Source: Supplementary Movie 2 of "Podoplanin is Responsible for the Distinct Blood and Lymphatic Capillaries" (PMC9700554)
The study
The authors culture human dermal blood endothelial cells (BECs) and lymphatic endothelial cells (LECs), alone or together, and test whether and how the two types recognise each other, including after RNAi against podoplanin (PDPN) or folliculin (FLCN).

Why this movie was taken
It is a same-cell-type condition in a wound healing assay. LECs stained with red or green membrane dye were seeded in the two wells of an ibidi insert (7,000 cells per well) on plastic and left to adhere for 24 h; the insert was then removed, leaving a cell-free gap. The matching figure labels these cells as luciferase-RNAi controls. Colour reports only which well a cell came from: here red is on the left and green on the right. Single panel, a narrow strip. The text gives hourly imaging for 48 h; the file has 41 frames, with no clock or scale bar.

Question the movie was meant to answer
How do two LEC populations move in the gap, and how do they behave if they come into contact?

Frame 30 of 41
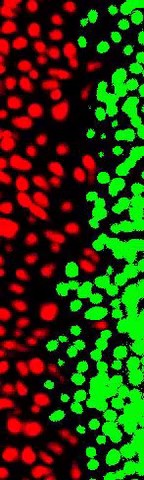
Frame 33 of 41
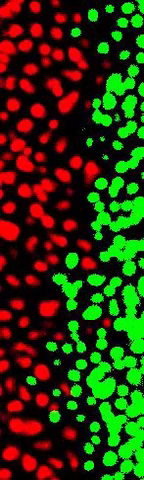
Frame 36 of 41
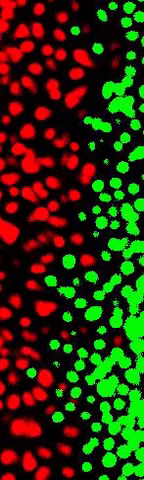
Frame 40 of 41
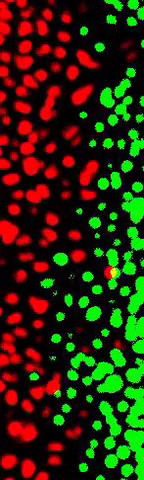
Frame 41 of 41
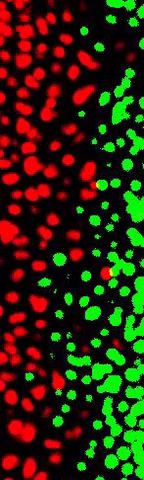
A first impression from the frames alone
Left-well cells that split at the border repeatedly place one product inside the other population. Frames: near the top, two neighbouring left-well bodies each split into two dimmer bodies. One rounds and brightens first, and the inner product of each pair later lies deep in right-well territory. Low in the strip, a left-well body presses against a right-well body for about three frames, then is replaced by two dim spots on either side of its former position. In the close-up, the inner spot keeps moving inward and down, ending more than a body width further among right-well cells by frame 41. The recurring pattern is a split at the interface, one product going in and one staying back. Knowledge: mitotic rounding transiently loosens adhesion, and daughters respread with new polarity. Inference: division may help a cell cross a same-type border that intact cells mostly do not cross. Chance placement of daughters, or breakup of internal stain, could give the same picture.

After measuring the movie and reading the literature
Dividing border cells leave daughters among opposite neighbours
In one movie of two groups of the same lymphatic vessel cell meeting, four border cells were seen to split and leave a product among cells from the other side, but three of the four were already past the border before splitting, so division is not shown to be what lets cells cross.

The two tests that would show division helps crossing are missing: a matched comparison with non-dividing border cells came out too noisy, and a division block or nuclear label cannot be had from this file. What follows is four events in one movie.

Two sheets of lymphatic endothelial cells, alike except for dye, meet about halfway through. The first reader's three splits are there. Near the top, two neighbouring red bodies split at frames 31-33, one rounding and brightening first. Low in the strip, a red body touching a green one gives way at frame 36 to two spots. A fourth splits at frame 32. In the two top cells the products are near equal, each below half of the mother's signal (19.0k to about 5k and 5k; 13.5k to 6.2k and 5.1k). Mitosis is therefore a good inference there. It is weaker for the low cell, whose outer product touches another cell, and for the fourth, whose shares are unequal. A body that never visibly split also lost half of its signal, so dimming alone is not proof.

In 4 of 4 followed splits the inner product ended deeper than its mother, with five or six of six nearest neighbours green. Counting every split-like event noted near the border, it is 4 of 7; two-lobed bodies rejoined at two of the other three sites.

The causal reading fares worse. Three of four mothers were already past the fitted border before splitting (+14, +15, +50 px). The fourth event's mother moved 40 px deeper in seven frames before dividing, and another cell moved from +6 to +29 px unsplit. Sister midpoints stay within 1.5 px of the mother and three of four axes are oblique, so one product is inner by geometry. The upper inner products drift into a sparse hole. Only one event of four, the second top cell, looks like crossing at division.

At the end, five of seven red bodies deep among green are split products, two of them from an invader that had already crossed. Division can raise the number of displaced cells; whether it raises crossing probability is untested.

No clean repeat appeared in three other movies, though the detector missed two of four known events and some candidates were not viewed. The source passages, Fig 5 and supplement text do not describe this. The nearest paper reanalyses these images and stops at 24 h because division would affect the boundary; fly and gut studies already link division to boundary challenge and interspersion. Real, but ordinary.

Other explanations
1) Division actively helps crossing. For: 4 of 4 inner products end deeper than their mothers. Against: 3 of 4 mothers already across; intact D mother and E gained as much or more depth (+40, +23); midpoints do not shift. The needed tests (matched non-dividing control, division block) failed or could not be run. About 12-15%. 2) Breakup of internal stain. For: two-lobed bodies near (70,432) and (88,250) rejoin; D is unequal; E loses signal without splitting. Against for A and B: near-equal products, mother replaced, lasting wide separation. About 10% for A-C, higher for D. 3) Unrelated cells appearing, or linking error: hourly-scale sampling and hand linking, with A and B products close together at f33-36, so their identities could be swapped. About 5-10%. 4) Border-fit noise: control cells show -43 to +31 px in 6 frames, as large as the daughters' gains; neighbour counts agree, but no statistical contrast is possible. 5) Display: green is thresholded, so the 'hole' may hold dim green cells.

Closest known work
Nearest: PMC10258918 (opened, passages): reanalyses the published images of this study, reports indiscriminate same-type mixing, and limits assays to 24 h because later division would make the boundary depend on proliferation. Same: names division as a contributor. Differs: follows no division event; simulation has no division. Left as new: only four followed splits in one movie, with product positions. PMC12951602 (opened, passages): divisions challenge and refine a Drosophila boundary, with a division block. PMC6302072 (opened, passages): cables limit division-caused mixing and orient divisions perpendicular to the boundary. PMC6023609 (opened, passages): neighbours wedge between daughters in tall epithelia; in low-aspect-ratio tissues progeny stay adjacent. PMC4268690 (opened, passages): division stirs an endothelial monolayer; no two-colour mixing.

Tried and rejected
Matched control of non-dividing border cells (11, 13 and 15 cells): inconclusive, border fit jumps. Automatic split calling: missed A and B, so no rates claimed. Loose red detection: contaminated by green-edge rings, replaced. Stain breakup: judged unlikely for A and B, not excluded for C and D. Green-side test: not possible, green is thresholded and saturated. Movie 4: not measured. Division block and nuclear marker: cannot be run on this file. No tool calls were left for further tests.

